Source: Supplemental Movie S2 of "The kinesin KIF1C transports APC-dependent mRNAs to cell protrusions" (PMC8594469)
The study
The authors ask how a group of mRNAs reaches particular places in the cytoplasm of mammalian cells, tracking single RNA molecules in living cells and testing the cytoskeleton and motor proteins.

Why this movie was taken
It is the drug-treated half of a before/after pair on the same cell. A live NIH/3T3 mouse fibroblast, freshly plated on fibronectin and in early spreading, stably expresses a reporter mRNA (β-globin coding sequence, 24 MS2 binding sites, mouse Net1 3'UTR) and MCP-GFP, which binds those sites, so single reporter RNAs appear as green spots. It was filmed 15 min after adding 10 µM nocodazole, which depolymerises microtubules. Spinning disk confocal, about 6.67 frames per second for 1 min; the printed clock runs 0 to 59 sec. Left: raw signal. Right: same signal with accumulated tracks of individual RNA spots overlaid (only tracks longer than 2.5 s; warmer colours mean higher linearity of the track). Scale bar 5 µm.

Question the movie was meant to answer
How do individual reporter RNA particles move in a cell treated with nocodazole?

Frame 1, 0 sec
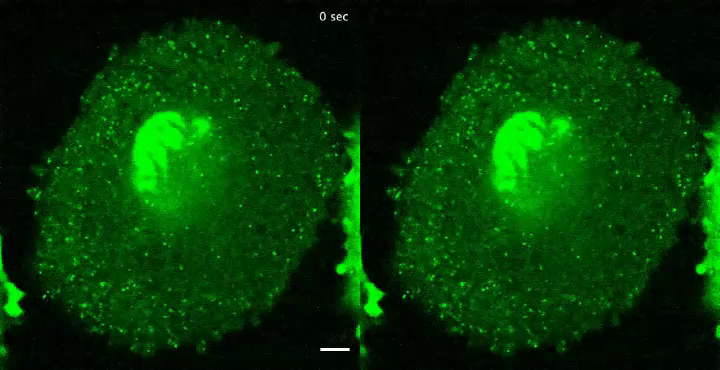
This fibroblast is making a reporter mRNA whose Net1 3'UTR acts as a peripheral address. MCP-GFP coats the MS2 hairpins, so each small cytoplasmic spot is probably one RNA with its bound proteins, while unbound MCP-GFP gives the diffuse haze. The saturated, crescent-shaped body with dark gaps is probably the in-focus part of the nucleus, since the MCP-GFP used in such reporter lines carries a nuclear localisation signal (PMC6639073).

In other work, Net1 belongs to a group of mRNAs carried outward along microtubules by the kinesin KIF1C (PMC12002053) and anchored at protrusion tips on stable, detyrosinated microtubules (PMC5638855). With nocodazole having had 15 minutes to dismantle those polymers, the movie asks which movements persist, and whether the delivered RNAs stay put.

The delivered pool has largely come off the rim. In the companion movie of this same cell before the drug, RNAs crowd the very margin in bright clusters, with well over half of the spots in the outer 3 µm; here that zone holds only about a third of them in a quarter of the area, no clusters line the edge, and spots are scattered through the outer cytoplasm. A mild outward gradient remains, sparser around the nucleus, perhaps because mixing is incomplete or the thick cell centre hides RNAs. The outline is rounder, its former RNA-filled corners gone. A focus difference could contribute. No tracks have accumulated, and microtubules are unlabelled.

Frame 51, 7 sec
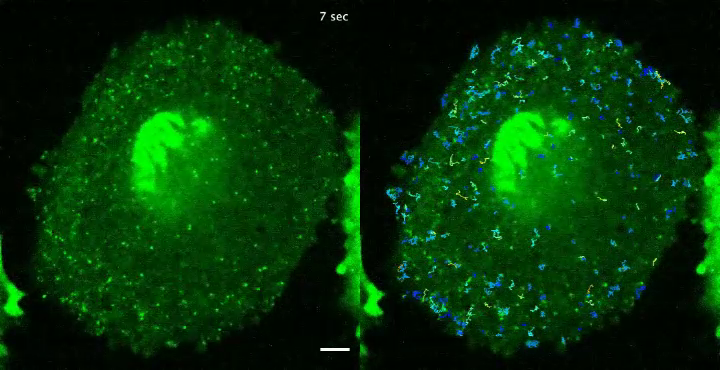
The reporter RNAs are mobile but make little headway: most wander within about a micrometre, leaving compact, tangled, low-linearity tracks. Kinesin cargo moving at about 1 µm/s, a typical speed in other work, would cover several micrometres in a straight line during the 2.5 s minimum track time, and in this cell before the drug some RNAs ran nearly 10 µm. No such long radial run appears, which fits loss of microtubule tracks. The few more linear paths span only about 2 µm and share no common outward or inward direction, so chance diffusive steps could produce them, although a short run on a surviving microtubule is possible.

RNAs near the margin wander as widely as those several micrometres inside: over 2.5 s they spread about 0.35 µm around their mean position in both zones. That is a change of state, because before the drug most marginal RNAs barely left their spot. Losing the microtubules therefore seems to have freed the edge pool as well as stopped delivery to it. The tighter wandering is now found deeper, toward the nucleus, where about a third of tracked RNAs stay within 0.2 µm, perhaps in more crowded cytoplasm. The 2.5 s cutoff favours slow, in-focus particles, so faster RNAs may be missed.

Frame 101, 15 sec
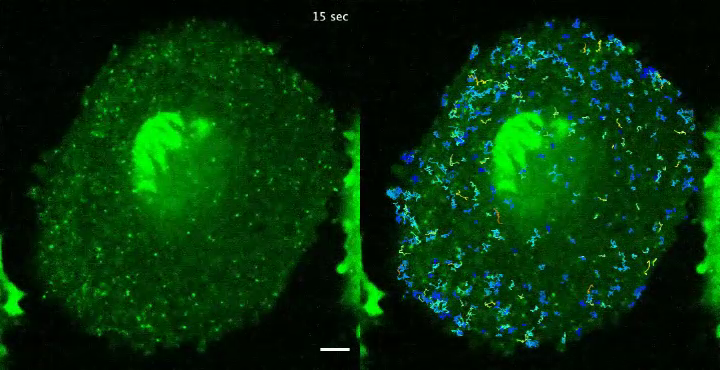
The reporter RNAs keep exploring locally without being shipped anywhere. Roughly twice as much track has accumulated, which reflects longer sampling rather than greater mobility, and nearly all of it remains tangled and low in linearity. Short open paths still point in mixed directions.

The straightest new path belongs to an RNA that moved about 3 µm toward the nucleus and ended beside it, taking about four seconds from just under 8 sec, then its track all but stopped growing. This is the wrong way for delivery to the edge. Among hundreds of wandering particles, a few such excursions are expected by chance, though a brief motor run on a leftover microtubule is possible. A longer stretch of track just inside the margin scores low in linearity and may be back-and-forth movement, overlapping paths or a mislinked pair of spots.

RNAs in the marginal projections produce compact tangles in the same places, but projections are themselves only 1 to 2 µm wide. RNAs across the outermost 2 µm still wander as far as those deeper in, so no special confinement at the edge is needed. The cell outline barely moves, so edge movement cannot account for this wandering.

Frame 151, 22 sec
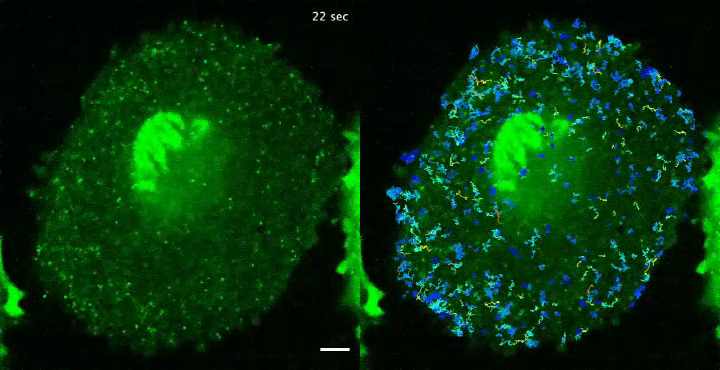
The reporter RNAs are still wandering rather than being transported. Over these seven seconds new tracks fill gaps throughout the cytoplasm, but they are again short and tangled, and the few straighter ones are only 1 to about 2 µm long with no shared direction. The straightest RNA path beside the nucleus has not lengthened, so that excursion did not become a sustained run.

Tight wandering is commoner in the interior than at the margin: compact tangles have built up below the nucleus and over the edge of the bright body, and well over a third of RNAs more than 8 µm from the edge stay within 0.2 µm over 2.5 s, against about a tenth in the outer 2 µm. That points to crowding or local tethering in the interior, although RNAs over the bright body could lie within, above or below it.

RNAs in the outer cytoplasm spread at about 0.07 µm²/s, roughly eight times faster than marginal RNAs in this cell before the drug. At that rate an RNA needs several minutes to about a quarter of an hour to cross 10 µm. Diffusion during the drug treatment is therefore enough to have scattered most of the former rim pool, and slow mixing can explain the mild outward gradient that is left.

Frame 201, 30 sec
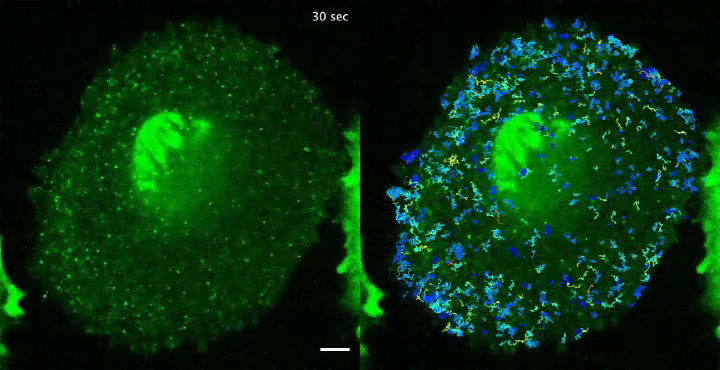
The reporter RNA pool contains particles of very different mobility, but few at the edge are held. Over these eight seconds a handful of spots in the outer 2 to 3 µm hardly move; the steadiest, one on the very rim and one about 2 µm inside it, keep their places to within 0.05 µm. Free diffusion at 0.07 µm²/s would typically have carried them about 1.5 µm. Such spots could be RNAs tethered to cortical actin or a bound partner, but the rim spot is exceptionally bright and rigid and may be an MCP-GFP aggregate or material stuck to the substrate. They are exceptions: only about one in eight edge RNAs stays within 0.2 µm over 2.5 s, whereas most did before the drug. Many interior spots change position or fade between moments, as expected for RNAs wandering in the plane and in depth.

Directed transport still has not appeared. One new, very straight path lies about 8 µm inside the margin, but it spans only about 2 µm, heads inward and stands alone. To the side of the nucleus, a small cluster of moderately linear paths now has arms in several directions, which argues against repeated runs along one surviving microtubule. The cell outline remains steady.

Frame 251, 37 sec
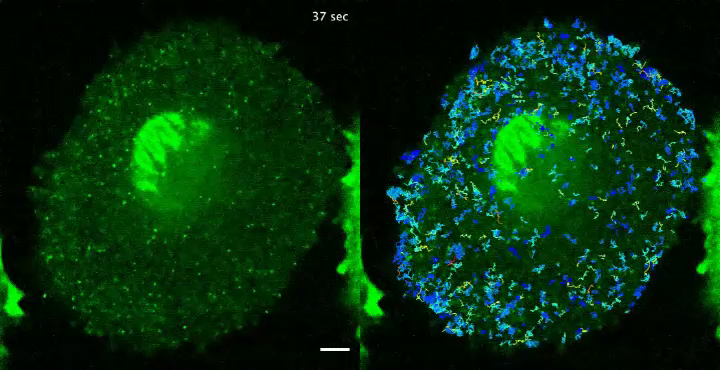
The reporter RNAs continue to wander with no sign of resumed delivery to the edge. New tracks mostly thicken the existing outer band and remain short and tangled. Two of the straighter additions lie at or near the margin to the side of the nucleus. They add only 1 to 2 µm and do not form an outward run, so they look like chance steps or movement constrained by the thin rim, perhaps by cortical actin. A short run on a residual microtubule remains possible.

Single RNAs stay crisp against the diffuse glow beside the bright crescent, which keeps its shape. Glow and crescent are probably one domed nucleus, with only part of it in focus and RNAs moving in the thin cytoplasm beneath: before the drug the same cell shows a rounder glow with a smaller bright patch, as one nucleus at a slightly different focus would. That would help explain the sparse tracks there, since less cytoplasm lies in the focal plane, and means track density alone may overstate what is left of the peripheral bias.

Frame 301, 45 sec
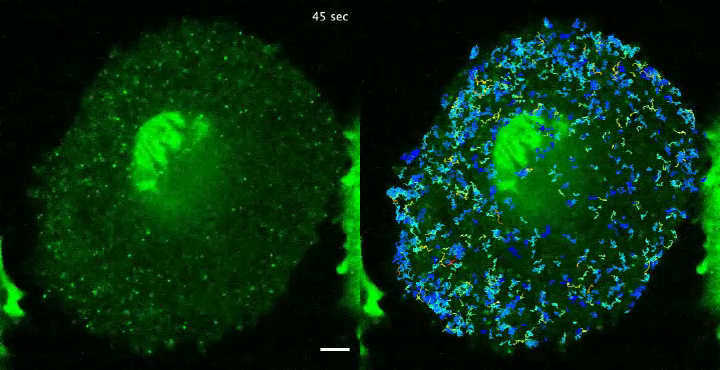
The reporter RNAs stay in the same regime: local wandering without sustained transport, three quarters of the way through the minute. Nearly all the tracks gained in these eight seconds are again tangled and low in linearity. One of the few straighter additions, between the nucleus and the margin near an older straight path, builds up over about four seconds but covers only about 2 to 3 µm and runs obliquely rather than out toward the edge. Two straight paths close together could hint at a surviving microtubule, but chance is enough to explain them at this track density.

New tracks now often fall on older ones, so a dense tangle may combine several RNAs passing through one place and does not by itself show confinement. Followed one at a time, RNAs in the outer 2 µm still spread as widely as those deeper in the outer cytoplasm. The cell outline and nucleus hold their shape, so neither cell movement nor bulk flow appears to be carrying the RNAs.

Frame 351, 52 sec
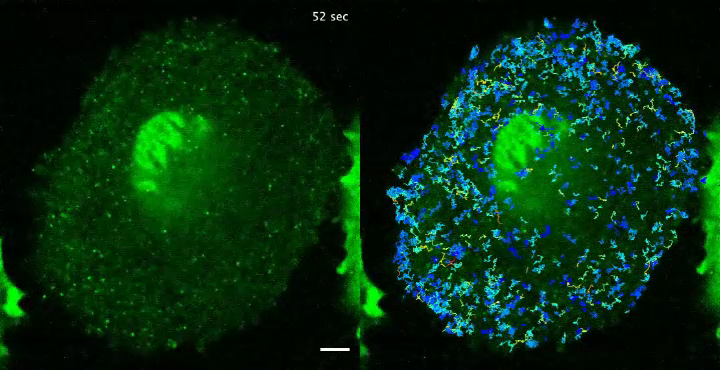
The reporter RNAs still show no directed transport, and what retention remains is mainly in the interior rather than at the cell edge. One spot just outside the nuclear glow has held its place to within about 0.2 µm since about 35 sec, whereas free diffusion at the 0.04 µm²/s typical of this inner region would have carried it well over a micrometre. Tethering to actin, a membrane or a larger complex could explain this, as could a static MCP-GFP aggregate. By contrast, a spot a few micrometres from it stays put for about three seconds and is then lost, probably by leaving the focal plane or moving off. Around half of the tracked RNAs more than 8 µm from the edge now stay within 0.2 µm over 2.5 s, against about a quarter in the outer 2 µm.

Newly added tracks are few, short and mostly tangled, and none extends into a long radial run. Their scarcity is no slowdown of the RNAs: bleaching has dimmed the cell by almost a third, leaving fewer detectable spots, and new tracks fall on old ones. Because holding is stronger inside than at the edge, local binding without microtubules does not explain the remaining outward gradient.

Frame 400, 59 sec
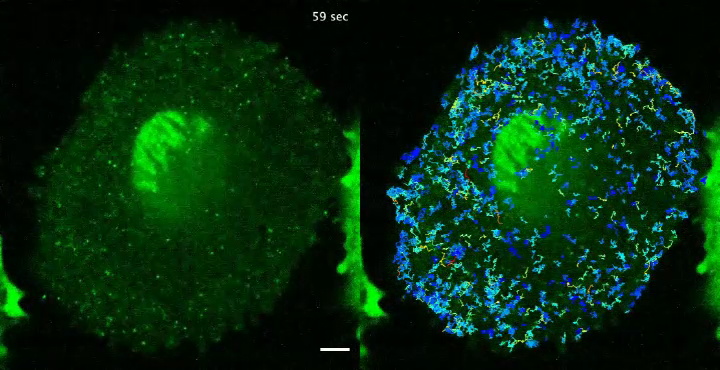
The reporter RNAs end the minute as they began, wandering locally with no sustained transport. The main addition is one unusually straight path between the nucleus and the nearest margin, which appears within about two seconds and then stops growing. It spans only about 2 µm and runs roughly along the nuclear side rather than outward, so it delivers nothing to the edge. A lucky diffusive path or a brief motor step on a residual microtubule could each produce it. Elsewhere, the few new tracks are tangled and mostly overlie older ones.

Over the whole minute, the movie shows diffusion-like wandering, some apparent tethering and rare short straight steps, with RNAs spread through the outer cytoplasm in a mild gradient. Before the drug this same cell had dozens of straight runs longer than 3 µm, mostly outward, and marginal RNAs held almost still in clusters; here almost no such run remains and edge RNAs move about eight times faster. This fits Net1-type RNAs needing microtubules both for long-range delivery and for staying at the edge, as expected if they are anchored on microtubule ends. Time and focus also differ between the two movies, microtubules are unlabelled, and one minute is too short to show whether the gradient finally disappears.

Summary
In other work, mRNAs with a Net1-type 3'UTR are carried outward along microtubules by the kinesin KIF1C (PMC12002053) and held near protrusion tips, probably on stable microtubules (PMC5638855). Before the drug, this cell kept bright RNA clusters on its very margin. Here, 15 minutes into nocodazole, those clusters are gone and MCP-GFP-coated RNAs are scattered through the cytoplasm, with only a mild outward gradient (0 sec). By 7–15 sec most have wandered only about a micrometre, leaving compact, low-linearity tracks. Rare straighter paths span about 2–3 µm, share no outward direction and stop growing: one moves toward the nucleus at 8–12 sec, others lie about 8 µm inside the margin at 30–45 sec, and one runs along the nuclear side by 55 sec. No long radial run appears. RNAs at the edge wander as freely as those several micrometres inside, at about 0.07 µm²/s; tight wandering is commoner toward the nucleus. A few spots stay nearly fixed. The cell outline persists to 59 sec. Loss of microtubules probably removes both the tracks and the edge anchor, leaving diffusion, crowding and some local binding, but the microtubules themselves are unlabelled.

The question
Reporter RNA particles in this treated cell mostly wander locally, without sustained directed transport; some barely move, and a few make short, straight excursions in mixed directions. The accumulated tracks at 15, 30, 45 and 59 sec show this: their number rises, but low-linearity tangles dominate throughout and none becomes a long run.

The movie answers the descriptive question clearly for particles trackable beyond 2.5 s. Set beside the pre-drug movie of the same cell, with dozens of straight runs over 3 µm and some near 10 µm, the absence of transport is most simply explained by the drug. Fast or out-of-focus RNAs may be missed, brief runs on residual microtubules remain possible, and depolymerisation itself is not shown.

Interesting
1. The edge pool has been released. Before the drug most marginal RNAs stay within 0.2 µm over 2.5 s; here only about one in ten does, and diffusion is about eightfold faster. Anchoring at the edge therefore seems to need microtubules, directly or through cell shape and contractility. Confidence is high for the change, moderate for the cause. Film the rim continuously through drug addition, with labelled microtubules, and repeat with parthenolide.

2. A mild outward gradient and tighter wandering near the nucleus remain. Incomplete mixing (several minutes to a quarter of an hour per 10 µm), crowding, or poorer detection in the thick cell centre could explain them. Confidence is moderate for the pattern, low for the cause. Follow whole-cell volumes for an hour after nocodazole, and compare a control 3'UTR.

3. Dark, finger-like gaps cut the bright part of the nucleus and persist throughout, becoming clearer as the signal dims, probably from bleaching. Similar stripes are already present before the drug, so nocodazole did not create them. They could be nuclear folds or regions excluding MCP-GFP. Confidence is low. Image lamin, DNA and actin in three dimensions.

